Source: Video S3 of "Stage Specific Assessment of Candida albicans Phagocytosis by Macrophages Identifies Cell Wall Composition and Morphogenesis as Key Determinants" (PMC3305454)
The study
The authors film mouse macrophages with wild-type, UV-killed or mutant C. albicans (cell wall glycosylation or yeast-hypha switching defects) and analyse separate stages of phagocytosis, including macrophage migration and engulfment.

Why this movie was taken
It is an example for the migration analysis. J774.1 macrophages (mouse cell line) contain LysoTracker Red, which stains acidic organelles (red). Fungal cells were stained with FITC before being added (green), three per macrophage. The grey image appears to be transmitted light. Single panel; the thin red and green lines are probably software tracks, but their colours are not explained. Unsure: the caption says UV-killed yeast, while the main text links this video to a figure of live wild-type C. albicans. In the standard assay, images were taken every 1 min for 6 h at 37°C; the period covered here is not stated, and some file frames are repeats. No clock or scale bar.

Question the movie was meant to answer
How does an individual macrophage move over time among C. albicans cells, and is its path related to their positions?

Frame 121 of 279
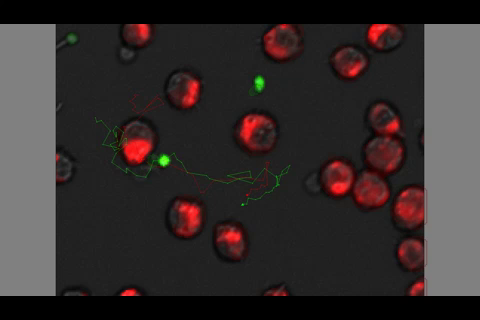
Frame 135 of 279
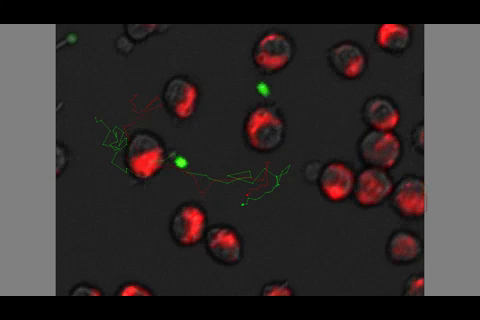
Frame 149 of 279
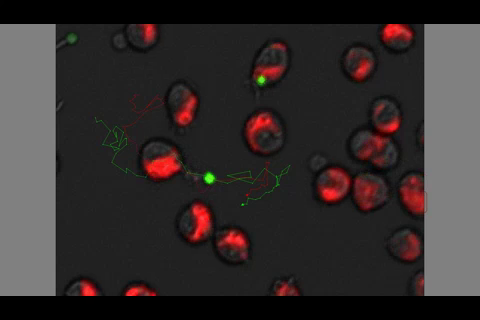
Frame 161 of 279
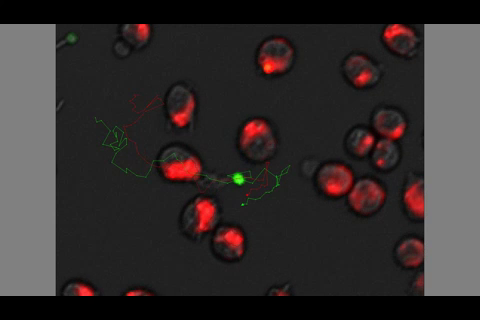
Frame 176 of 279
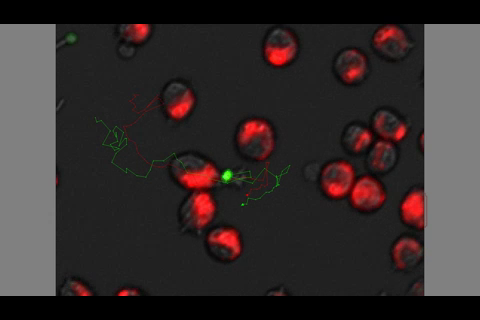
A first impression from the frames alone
A yeast is shuttled out and back ahead of the macrophage body, possibly on a thin lamella, before capture. Seen: unstained wisps grow into a textured zone ahead of the lysosome-rich body. The yeast moves ahead (149-166), jumps back toward the body (176), out again (182-198), then returns onto the body (206-221). The zone reaches or passes the yeast at several points (158-176, 206-213). Inference: much of the chase may be contact, with weak adhesion to a flat lamella repeatedly lost and regained and rearward actin flow giving the final pull. A centroid track of the cell body would score this contact phase as pursuit at a distance.

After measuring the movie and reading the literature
Chased yeast already touches a thin macrophage extension
In the paper's one example of a macrophage hunting a yeast, a thin unstained extension of the cell already spans to the yeast at nearly every time point of the last part of the chase, so that part is not shown to be pursuit at a distance; whether the extension carries the yeast is likely but untested.

The movie is the paper's showcase of a macrophage 'tracking' a yeast (Figure 1A-C). I asked whether the macrophage already reaches the yeast while the tracks still show a gap. This is one cell and one capture. What would settle the cause, a membrane label and faster imaging, is missing, and one test I could run came out against the causal reading: early in the movie (frames 3-107) the yeast moved as far without a visible bridge (median 8.0 px, 15 steps) as with one or in contact (5.0 px, 7 steps).

The description itself holds. The yeast runs ahead to x = 250 px by frame 167, returns 23 px in one interval at 176, runs out again to 289 px by 198, and meets the body by 207-213. A fixed fungus steps only 0.38 px. Between the lysosome-filled body and the yeast lies a stranded, unstained zone growing from the cell. It fills the whole gap in 12 of 13 gap frames from 139 to 204 and most of it in the other; the same test finds a full bridge in only 2 of 17 gap frames earlier. Other directions round the cell are mostly empty. At 176 strands extend past the yeast; at 158-172 the zone reaches it without clearly passing it.

So late in the chase the macrophage very probably touches the yeast with thin membrane. That this membrane carries it is the more likely explanation of the out-back-out jumps, since yeast do not swim and common drift is excluded, but it is untested. A second yeast also moved with no visible bridge in frames 80-130, so contacts too thin to see, or local fluid motion, must play a part somewhere. The two yeasts' velocities are uncorrelated. Loss and regain of adhesion and rearward actin flow cannot be resolved. In the final approach the body advances at least as far as the yeast returns.

The paper reads the episode as sensing and homing followed by contact, and uses acceleration beyond 15 µm to suggest a chemotactic signal. In this example the cell centre is around a body diameter from the yeast for most of frames 139-198 although the gap is already bridged. These late frames therefore cannot serve as evidence of pursuit without contact. They do not refute chemotaxis, the earlier approach, or the population velocities in Figure 2.

Related behaviour is known: J774.1 cells hold bacteria through long-lived filopodia and then lift them with lamellipodia, and neutrophils push yeast-wall particles before engulfing them. What is left as new is one bridged, back-and-forth yeast inside a published chase; other movies did not allow the test to be repeated.

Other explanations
(1) The yeast is moved by fluid or random motion and the cell truly follows, its protrusion merely reaching toward it; about 25%. For: unbridged steps are as large as bridged ones early on; the second yeast moved unbridged. Against: the two yeasts' velocities are uncorrelated (r -0.26 to -0.08, n=14-17), the second yeast stayed within a median 0.8 px per step in frames 6-75, and the immobile fungus shows no drift. Local flow made by the macrophages is not excluded; nor are contacts too thin to see.
(2) Contact plus chemotactic steering: compatible with the claim and not excluded. The approach before about frame 112 may be real sensing.
(3) A second macrophage helps: the upper neighbour has a small process near the yeast at about 190-196 and lies within a few px in some frames; about 10%, for the outward step at 184-198 only.
(4) Overlay lines, haze or compression; about 3%. The printed tracks are static and subtracted, and the cell-free background gave the same result.
(5) The zone belongs to the fungus; about 2%. It is rooted on the macrophage and changes every frame.

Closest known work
Nearest: PMC3791455 (opened by keyword). J774.1 macrophages hold surface-bound E. coli with filopodia for up to 40 min before a lamellipodium lifts them. Same: macrophage line, long thin contact before the body arrives. Differs: bacterium, bound substrate, filopodia alone did not move it.
PMC3029235 (opened by keyword): human neutrophils push zymosan outward (1.03 µm) before engulfing. Same: outward push of a fungal-wall target. Differs: neutrophil, pipette-held target, short distance, minutes.
PMC5715939 and PMC4238376, opened by keyword: same J774.1-Candida tracking assay; no pushing or dragging in the passages found. PMC3809565, opened: no match.
PMC6746390 (abstract only): 'shuttling' means transfer between cells, a different process.
LEFT AS NEW: a yeast in a published pursuit example is bridged by the macrophage's protrusion through much of the chase and makes out-back-out jumps while bridged. One event; carrying unproven.

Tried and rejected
Bridge as predictor of movement: not supported in frames 3-107, and not testable in 112-213, where only 2 of 22 entries are unbridged. Body segmentation by opening failed where cells touch (153, 161, 172 and several frames after 204). Whole-movie background was contaminated by haze and redone with cell-free backgrounds. Automatic red-centroid tracking jumped to a neighbour after 167; hand-read, interpolated body positions were used. Common flow for both yeasts: rejected by uncorrelated velocities, but local flow is not. Zone passing the yeast at 158-172: not confirmed. No µm values for S3 (no scale bar). Four searches on pushing or dragging gave no closer match.

